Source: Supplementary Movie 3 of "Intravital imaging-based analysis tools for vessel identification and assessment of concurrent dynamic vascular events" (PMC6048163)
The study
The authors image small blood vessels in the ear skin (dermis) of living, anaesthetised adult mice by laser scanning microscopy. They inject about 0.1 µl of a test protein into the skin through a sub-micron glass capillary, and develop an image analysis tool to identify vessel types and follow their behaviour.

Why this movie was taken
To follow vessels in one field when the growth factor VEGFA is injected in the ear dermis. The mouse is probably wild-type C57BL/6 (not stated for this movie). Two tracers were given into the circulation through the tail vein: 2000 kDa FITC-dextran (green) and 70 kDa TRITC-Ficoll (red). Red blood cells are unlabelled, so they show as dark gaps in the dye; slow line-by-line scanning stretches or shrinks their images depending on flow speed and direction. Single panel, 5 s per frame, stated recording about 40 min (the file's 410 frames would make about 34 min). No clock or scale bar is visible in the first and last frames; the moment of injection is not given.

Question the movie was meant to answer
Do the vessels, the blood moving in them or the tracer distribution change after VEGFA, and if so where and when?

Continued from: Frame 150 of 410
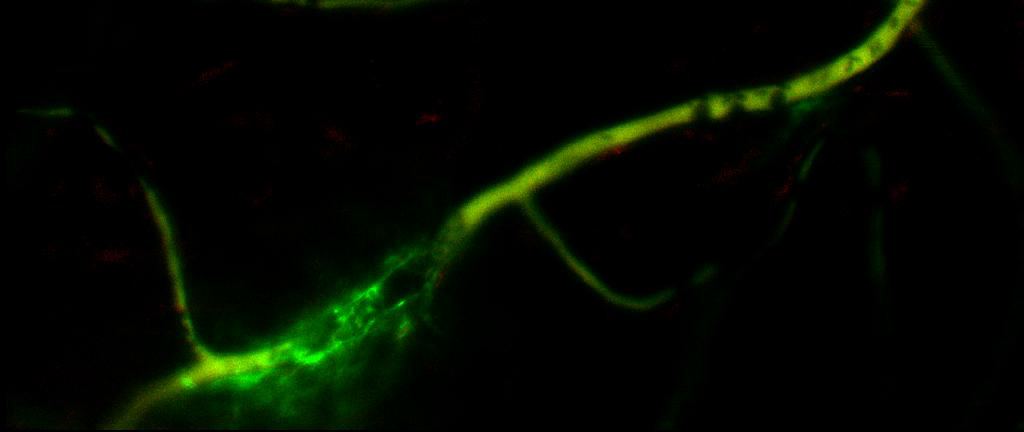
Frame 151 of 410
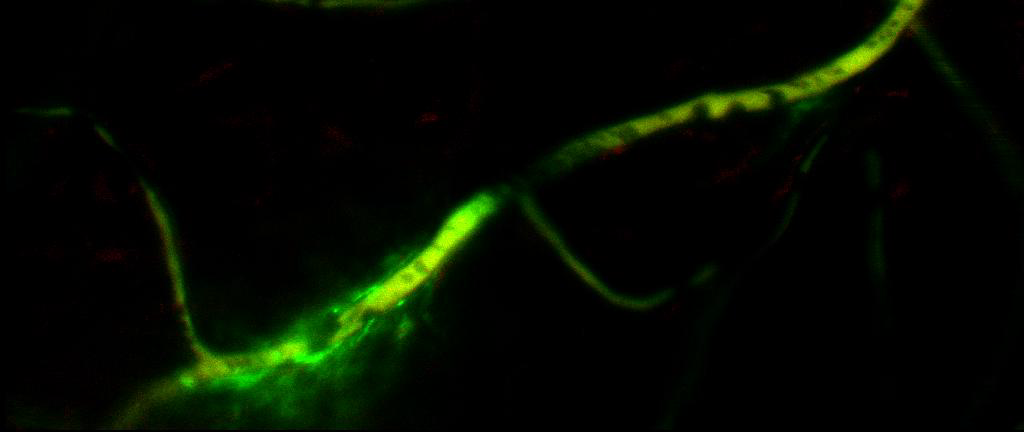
The plug in the leaking segment gives way within 5 s, ending a stall of about three minutes. Bright plasma carrying both tracers, with a few red-cell gaps, replaces the dark oval and reaches almost to the branch point, while the lumen at the branch point and just beyond it turns almost dark. The simplest reading is that the packed cells were pushed out toward the far junction with plasma behind them, the direction blood took before the leak. A single 5 s step leaves this path uncertain, and dense cells arriving from the side branch are an alternative. Either way, packed, mobile cells fit better than a firm clot or lasting compression.

Toward the bend the plasma thins to a crooked thread, so part of the lumen may still be obstructed. Two notches between the branch point and the far junction stay almost in place despite this turnover, so they may be wall-attached leukocytes rather than stalled red cells.

Dextran's perivascular meshwork and haze do not visibly extend, so restored plasma has not yet produced new leakage.

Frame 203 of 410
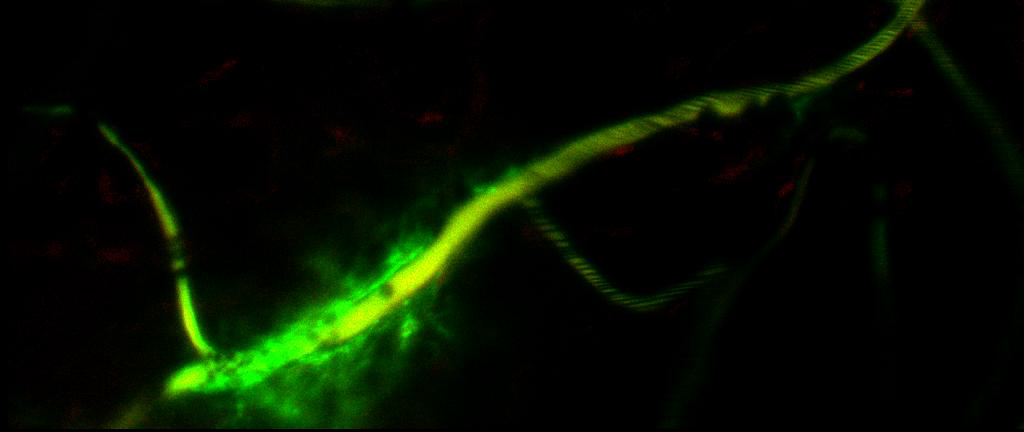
Blood is bypassing the leaking segment, which has become a nearly stagnant pocket, so the re-entry in the last note was no lasting recovery. For about 30 s the dense cells run out toward the far junction with plasma behind them. Flow in the segment then reverses: over nearly four minutes a mass of blood cells creeps toward the bend, plasma advancing behind it, and ends as grainy dark bodies where the thin vessel joins. Gaps in the thin vessel creep slowly away from the bend. Both tracers brighten in the trapped plasma, most clearly in the thin vessel, as expected if water filters out faster than the tracers; the meshwork overlying the plug is mainly dextran. Platelets or leukocytes may add to the plug.

The side branch first carries separate gaps toward the branch point, nearly stops, then speeds up to fine oblique streaks, as does the far-junction half of the main vessel. These two now probably form the through-route.

Near the far junction, this half also narrows by about a third late in the interval, while the stretch nearer the branch point keeps its width. Local contraction is likely, although lower pressure is possible. Notches there persist and could be contraction or attached cells.

Dextran leakage thickens and extends to the branch point. VEGFA remains plausible but unproven.

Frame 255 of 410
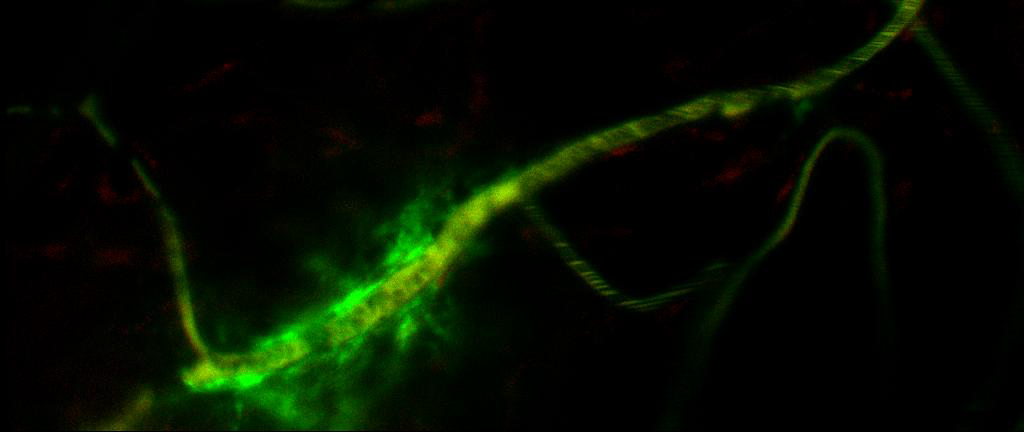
Blood breaks through the plug and reperfuses the leaking segment, so the stagnant pocket in my last note was not permanent. For about two minutes the cell mass creeps around the mouth of the thin vessel with plasma close behind. The thin vessel then loses its bright trapped plasma within about 5 s, and its lumen, now carrying dimmer ordinary plasma and passing gaps, becomes continuous with the main vessel. Fresh blood replaces the trapped plasma from the bend first and reaches the branch point about a minute later, so the thin vessel is more likely an inlet than an outlet here. A loosely packed red-cell plug fits this better than a firm clot.

The plasma washed out had become brighter in both tracers while stagnant, supporting water loss through the open wall. Grainy blood replaces it, but late in the interval cells in the segment creep briefly back toward the bend, so its flow direction is still unstable. Dextran's meshwork outlasts the washout, confirming it is extravascular; its area hardly changes.

The far-junction half stays narrow and streaked. Its notches become shallower, through a focus change or cells leaving, and the capillary loop returns to view. The side branch remains perfused, and VEGFA remains a plausible trigger.

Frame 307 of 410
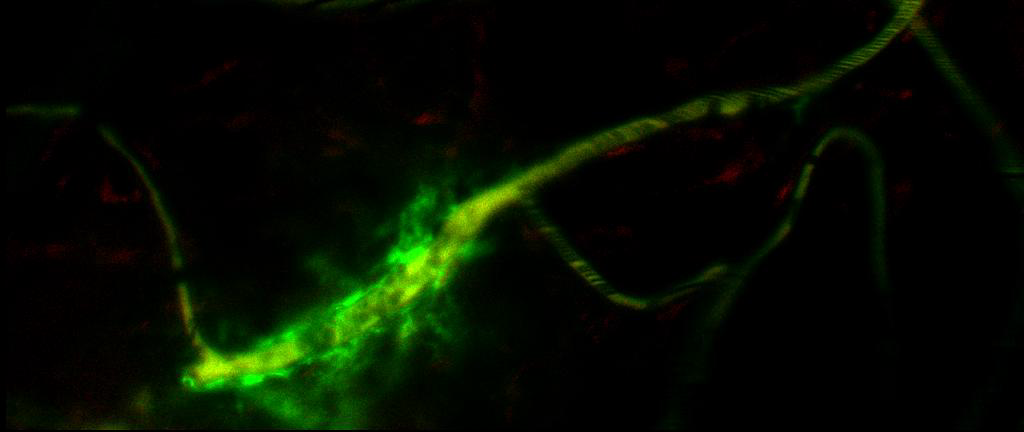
Blood exchange in the leaking segment is now sustained but slow and changes direction, while the leak stays near a plateau. For about four minutes, rounded blood cells keep rearranging in a lumen that holds both tracers, so full stagnation has not returned. When slow enough to follow, the cells creep toward the bend for about a minute, hesitate, creep that way again, and near the end turn toward the branch point. Small differences between the pressures at the segment's two ends probably decide this. Toward the far junction, cells still smear into fast streaks.

The thin vessel carries plasma broken by gaps that move toward the bend when they can be followed, which supports it as an inlet. While cells in the leaking segment also move toward the bend, the vessel continuing beyond it is the likely outlet, perhaps with some loss through the wall.

Dextran's meshwork remains but hardly extends despite renewed plasma supply. Some junctions have probably resealed, although low pressure or a balance between escape and clearance could also explain this.

Midway along the segment, one interruption stays in nearly the same place while cells rearrange on both sides; an attached leukocyte or local narrowing is likely. Notches in the far half also persist, so fixed wall indentations remain possible. The side branch and capillary loop stay perfused.

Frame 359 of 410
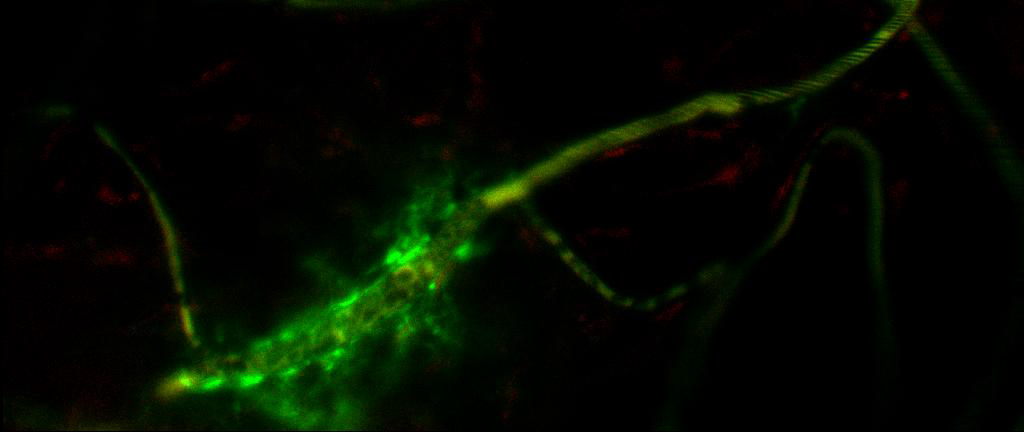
The whole network slows for about 50 s, and its slow cells reveal the route blood is taking. From about 15 s into the interval, fast streaks in the main vessel and side branch give way to separate cells, and gaps become resolvable in the capillary loop. Cells in the leaking segment creep toward the branch point, those just beyond it move on toward the far junction, and side-branch cells creep toward the branch point. Both vessels therefore feed the far-junction half of the main vessel, where oblique streaks then return. Because several branches slow together, a shared dip in driving pressure is likely. A brief slowdown recurs in the side branch at the end.

The leaking lumen stays plasma-rich for about 105 s, then clears from the bend side within about 15 s and becomes dim and filled with rounded, changing cell gaps. Incoming cell-dense blood probably pushed the plasma out through the branch point. Ficoll persists between the cells, so a renewed complete stall is unlikely.

Plasma also brightens and fades in the vessel continuing beyond the bend, so blood exchanges there too. Plasma crosses the midway interruption, so my fixed-obstruction reading was too strong; partial narrowing remains possible. Dextran's meshwork persists without clear extension, consistent with a leak near plateau, but not proof of resealing.

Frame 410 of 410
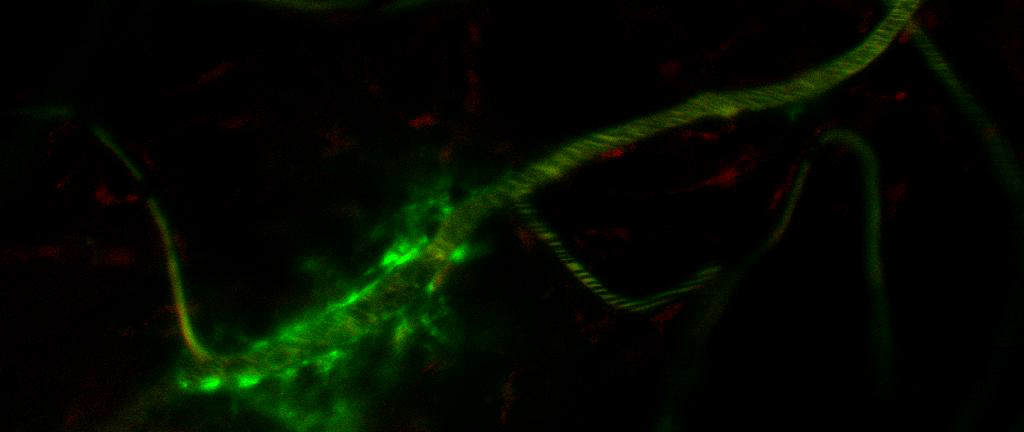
The far-junction half of the main vessel reopens, and at the end blood runs faster through the leaking segment. Near the far junction, the plasma column broadens progressively over most of these four minutes, by about 60%, returning to about the width it had before it narrowed; nearer the branch point it gains about a fifth. The side branch keeps its width and the capillary loop changes little, so a focus shift is unlikely to explain this. Relaxing mural cells or higher pressure probably reopened a contracted stretch. The notches nearly disappear as it widens, which weakens my attached-leukocyte reading; local contraction fits better. VEGFA-driven nitric oxide or ordinary vasomotion could cause this.

For most of the interval the leaking segment alternates between plasma-rich and cell-dense states, with rounded gaps creeping toward the branch point when they can be followed. In the last 30 s it flushes: its plasma clears and the dimmer lumen carries fine oblique streaks, as the side branch and far-junction half do.

Dextran's meshwork persists without clear extension. Partial resealing or escape balanced by clearance could explain this; the brisk flow is too brief to test it. Overall, the movie shows focal leakage with unstable local perfusion and changing calibre; without injection time or a control, VEGFA remains a plausible but unproven cause.

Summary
Dermal endothelium retains large plasma molecules, while upstream pressure and uneven branching set flow and haematocrit. For the first 4 min (frames 1–47), both tracers stay in the lumen; at about 3.5 min a plasma front shows blood probably running from the bend toward the far junction. The main vessel then creeps and begins to dilate. At about 5.4 min (frame 66) the barrier fails focally near the bend, as flow restarts. Dextran's perivascular meshwork and haze grow until about 18 min; a weaker leak in the far half shrinks to a remnant. From about 9 min (frame 112) plasma converges on the leaking segment from both ends and a plug of cells forms. It is pushed out at 12.5 min (frame 151), but reverse creep builds a second plug at the bend. Meanwhile the side branch speeds up and the far half narrows. From about 19 min fresh blood clears that plug, probably through the thin vessel. The leak plateaus while flow in the segment stays slow and reverses at times. From about 30 min the far half reopens; fast streaks fill the segment only in the last 30 s. Times assume 5 s per frame.

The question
Yes for change, no for cause. The tracer distribution changes: dextran is confined through frame 65, outside the vessel from frame 66, extensive by frames 110–215 and persistent to frame 410. Faint Ficoll-channel signal spreads too, roughly matching dextran only farther from the vessel. Calibre changes: the main vessel widens by about a third before both the leak's growth and the focus shift, and the far half later narrows by about a third and reopens. Red cells slow in the leaking segment for most of frames 112–403, but fluctuations before the leak make flow alone a weak VEGFA readout. In a companion movie of this study, where labelled VEGFA is visible, dextran leakage begins about 2.5–5 min after it appears. Tissue movement here at about 3 min (frames 36–38) would give a similar delay if it marks injection, which is a guess. Without a known injection time or vehicle control, this movie cannot attribute the changes to VEGFA.

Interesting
First, dextran dominates beside the vessel, whereas faint Ficoll is spread more evenly through the dermis; the companion movie shows the wider Ficoll spread more strongly. Matrix or basement membrane may retain the 2000 kDa dextran while Ficoll disperses. Confidence is moderate, since detection sensitivity may differ. Swapping fluorophores and calibrating each channel would test it.

Second, contents enter the leaking segment from both ends while its cells pack together (frames 112–150), and plasma trapped later brightens in both tracers before washing out (frames 160–245). Water loss through the wall may raise local haematocrit and plug the segment. The movements are clear, the cause only probable. Labelled red cells, platelets and leukocytes, with fast line scans, would test it.

Third, the leak stops extending although plasma supply returns (frames 255–410), while the far half contracts and reopens. Junctions may partly reseal as mural tone changes. Confidence is low. A second tracer of another colour, given late, would test resealing; pericyte and VE-cadherin reporters would show wall changes.

